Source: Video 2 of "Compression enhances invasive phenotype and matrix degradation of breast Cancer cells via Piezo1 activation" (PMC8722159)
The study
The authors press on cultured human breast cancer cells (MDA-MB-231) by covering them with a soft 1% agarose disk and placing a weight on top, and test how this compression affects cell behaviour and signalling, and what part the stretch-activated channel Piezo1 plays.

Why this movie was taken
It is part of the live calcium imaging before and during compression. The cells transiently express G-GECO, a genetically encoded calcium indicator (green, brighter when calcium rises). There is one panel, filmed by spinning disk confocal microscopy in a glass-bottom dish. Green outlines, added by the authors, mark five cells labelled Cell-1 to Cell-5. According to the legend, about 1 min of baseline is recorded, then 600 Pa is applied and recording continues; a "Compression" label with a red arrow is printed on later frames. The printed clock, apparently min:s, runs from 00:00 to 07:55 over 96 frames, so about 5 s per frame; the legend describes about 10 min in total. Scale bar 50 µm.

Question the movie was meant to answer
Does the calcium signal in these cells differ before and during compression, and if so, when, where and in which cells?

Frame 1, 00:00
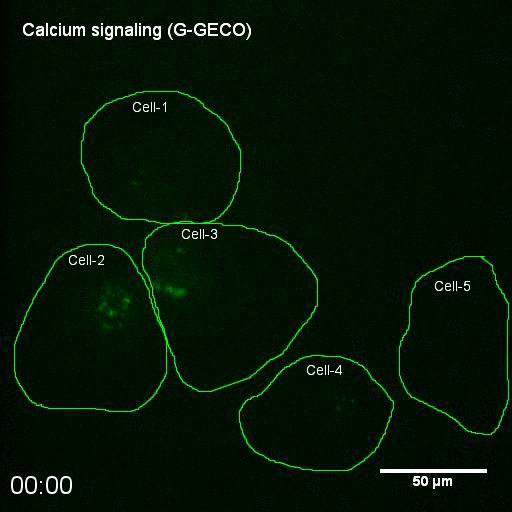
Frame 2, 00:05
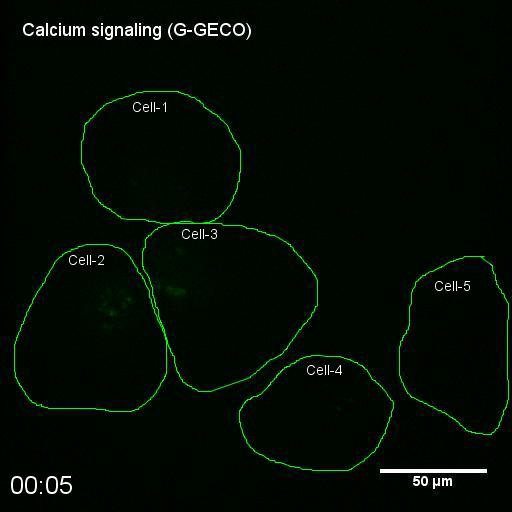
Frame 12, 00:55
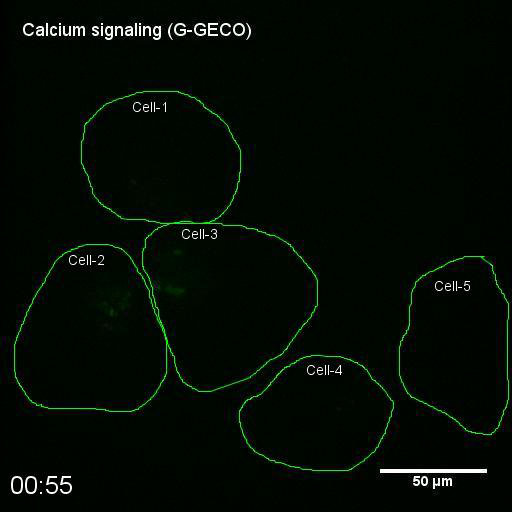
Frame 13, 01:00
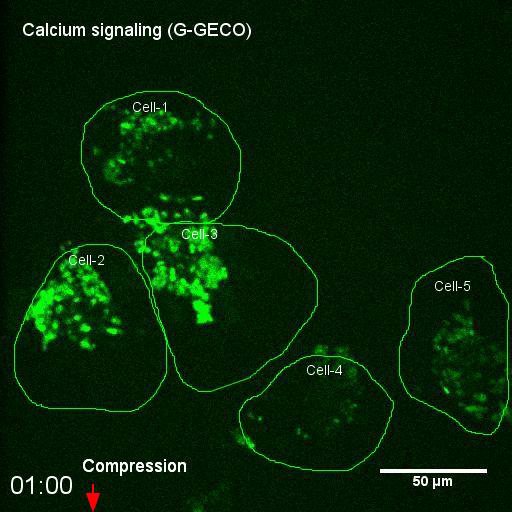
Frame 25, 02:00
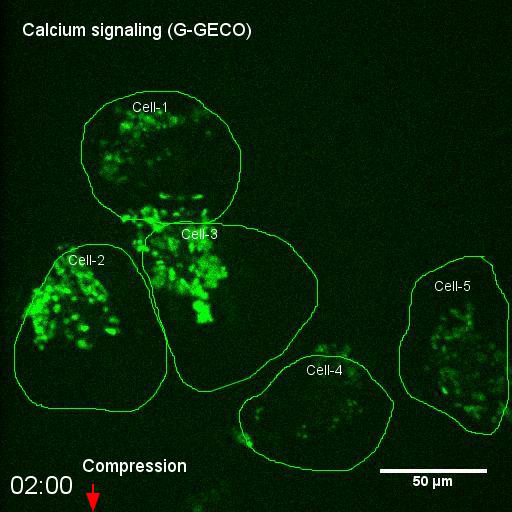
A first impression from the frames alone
The jump at loading replaces the baseline puncta with a different set and raises the empty background too, so it is not a simple in-place calcium rise. Seen: between 00:55 and 01:00 dense puncta appear in all five cells. In Cell-2 the faint baseline cluster lies toward the Cell-3 side, while the new puncta lie on the opposite, outer side. The cytoplasm between puncta stays as dark as its surroundings, and the background rises about fourfold (notes). Established: a cytosolic calcium indicator should brighten diffusely and in place, without raising empty background. Inference: the load probably changed focal plane, field or light level, or flattened organelles into focus. A real calcium rise could be hidden beneath this, so any before/during ratio from fixed outlines would mix the two.

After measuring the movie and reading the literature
Calcium jump coincides with a changed image
At the moment the weight goes on, this one movie switches to a brighter-scaled view showing different spots in the cells, and similar spot changes recur later without a new load, so its sudden brightening cannot be read directly as calcium rising in place, although a real rise may be hidden in it.

The movie is meant to show calcium rising when a 600 Pa load lands on breast cancer cells. The first reader suspected that the image itself changes at that moment. It does, though the cause is untested: there are no metadata, raw files or sham-load movie.

Between 00:55 and 01:00 the empty background brightens 4.1-fold, nearly uniformly and even in the dark edge strip. That is what a change of gain, exposure or display scaling would do; frame 1 to 2 already shows such a step, 2.5-fold downward, with every punctum in place.

Gain alone is not enough. In 4 of 4 cells that have baseline puncta, their positions are no more punctate after loading than shifted positions, while the same test finds them in place throughout the baseline in 4 of 4 and within later blocks in 14 of 15 cases. Replacement is not perfectly clean: overlap slightly exceeds chance in Cells 2 and 4, and mean signal at old positions rises less than background in two cells but more in the other two. Puncta-free cell areas match the surroundings in three of four samples. No single lateral shift aligns the scenes, so a changed plane, or flattening that brings other vesicles into it, is inference.

The strongest context was missed at first. The movie breaks again at frames 34, 55 and 76, exactly 21 frames apart. At 34 and 55 puncta are again replaced with no load marked, and at 55 the field jumps about 38 pixels (about 18 um); at 76 the change is small. The load frame is therefore probably also a join. The clock ends at 7:55 while the legend says 10 minutes. Against this, only the load break carries a large background step; later ones change it by 1-8%.

Does this abolish the calcium response? No. Cell-to-background ratios rise in 5 of 5 outlines. In the Fluo-4 movie the empty corner is steady, and 2 of 4 cells brighten diffusely and then fade, although its pattern changes too. The paper plots the response lost with EGTA, GsMTx4 or Piezo1 knockdown, and an independent group reports Piezo1-dependent calcium entry under compression. A real rise is plausible, but this movie cannot size it.

The paper plots the jump as calcium; its calcium method describes no background subtraction, focus control or joins. Its plotted baseline is flat where this movie's falls, so the published numbers may rest on other or unscaled data: the critique covers this movie, not Fig. 3. The confound is familiar; the nearest work under compression uses ratio dyes and deeper volumes. Verdict: observation confirmed, ordinary imaging artefact, low biological interest.

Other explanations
1. Genuine calcium rise as sole cause (about 5%). For: 5 of 5 outlines rise beyond background; the published curves lose the jump with EGTA, GsMTx4 and Piezo1 knockdown and are reduced with Gd3+ (Fig. 3e,f); in Video 1, 2 of 4 cells brighten diffusely and decay over steady corner background. Against: empty background rises 4.1x and puncta are replaced in 4 of 4 testable cells. As a hidden COMPONENT, 50-60%; untested here.
2. Pure gain, exposure or display change (below 3% alone). For: frame 1-2 is exactly such a step; old positions rise 2.8-5.2x around 4.1x. Against: new positions appear and cell/background rises in 5 of 5.
3. Pure lateral field shift (about 4% alone). For: one occurs at 55; Cell-3 gives a moderate peak at 12-13 (0.43-0.44, next best 0.31; flipped nulls 0.09-0.17). Against: that shift (-18, +40 px) is not shared by Cell-2 (0.24, null up to 0.23) and the background is not explained.
4. Vesicles flattened or moved into focus by the load in one continuous recording (about 20% as main source of the new puncta; overlaps with the best explanation). For: Fig. 1b height loss; break falls at the load. Against: similar replacement at 34 and 55 without a marked load.
5. Calcium or pH response within punctate organelles (about 4%). For: signal is largely punctate. Against: no excess local contrast at old positions in 4 of 4 cells.

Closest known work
Nearest opened: PMC4282695, confocal calcium imaging of chondrocytes during compression. Same: calcium imaging while load deforms cells. Differs: Fura Red/Fluo-4 ratio and a 10 um-deep image volume, choices that limit this confound. PMC7318612 (opened): axial shifts of a few micrometres falsely change the intensity of small structures; same artefact type, mouse cortex.
PMC8722159 (source, opened): same event read as Piezo1-dependent influx; artefact not discussed.
PMC12959397 (opened): Piezo1-dependent Rhod-2 rise in mammary tumour cells after 3 min compression; supports a real response existing, different method. PMC12402161 (opened): constriction raises calcium in melanoma cells (Calbryte 520).
PMC5771076 (opened): RED R-GECO variants form non-functional lysosomal puncta; only a lead for G-GECO.
PMC10880540 (abstract only): single-wavelength intensity depends on path length and excitation.
Left as new: only the specific demonstration for this movie; no new biology.

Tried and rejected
My earlier statement that old puncta rise less than the background held in only 2 of 4 cells (Cells 1, 2) and is withdrawn as a general claim; replaced by the position test of a check. Whole-field and per-cell translation at 12-13 with flipped nulls: no shared shift. A first registration with too thin a mask gave misleading zero-shift correlations from fixed outlines, discarded; log-DoG version kept a weak zero-shift bias, so only clear peaks are used. Frozen baseline frames: noise uncorrelated (-0.03 to 0.04), rejected. Frame 1-2 drop as bleaching or calcium fall: rejected, empty background falls equally. Noise-variance gain test: suggestive only. Sharpness score: noise-dominated, not used. A check timed out.

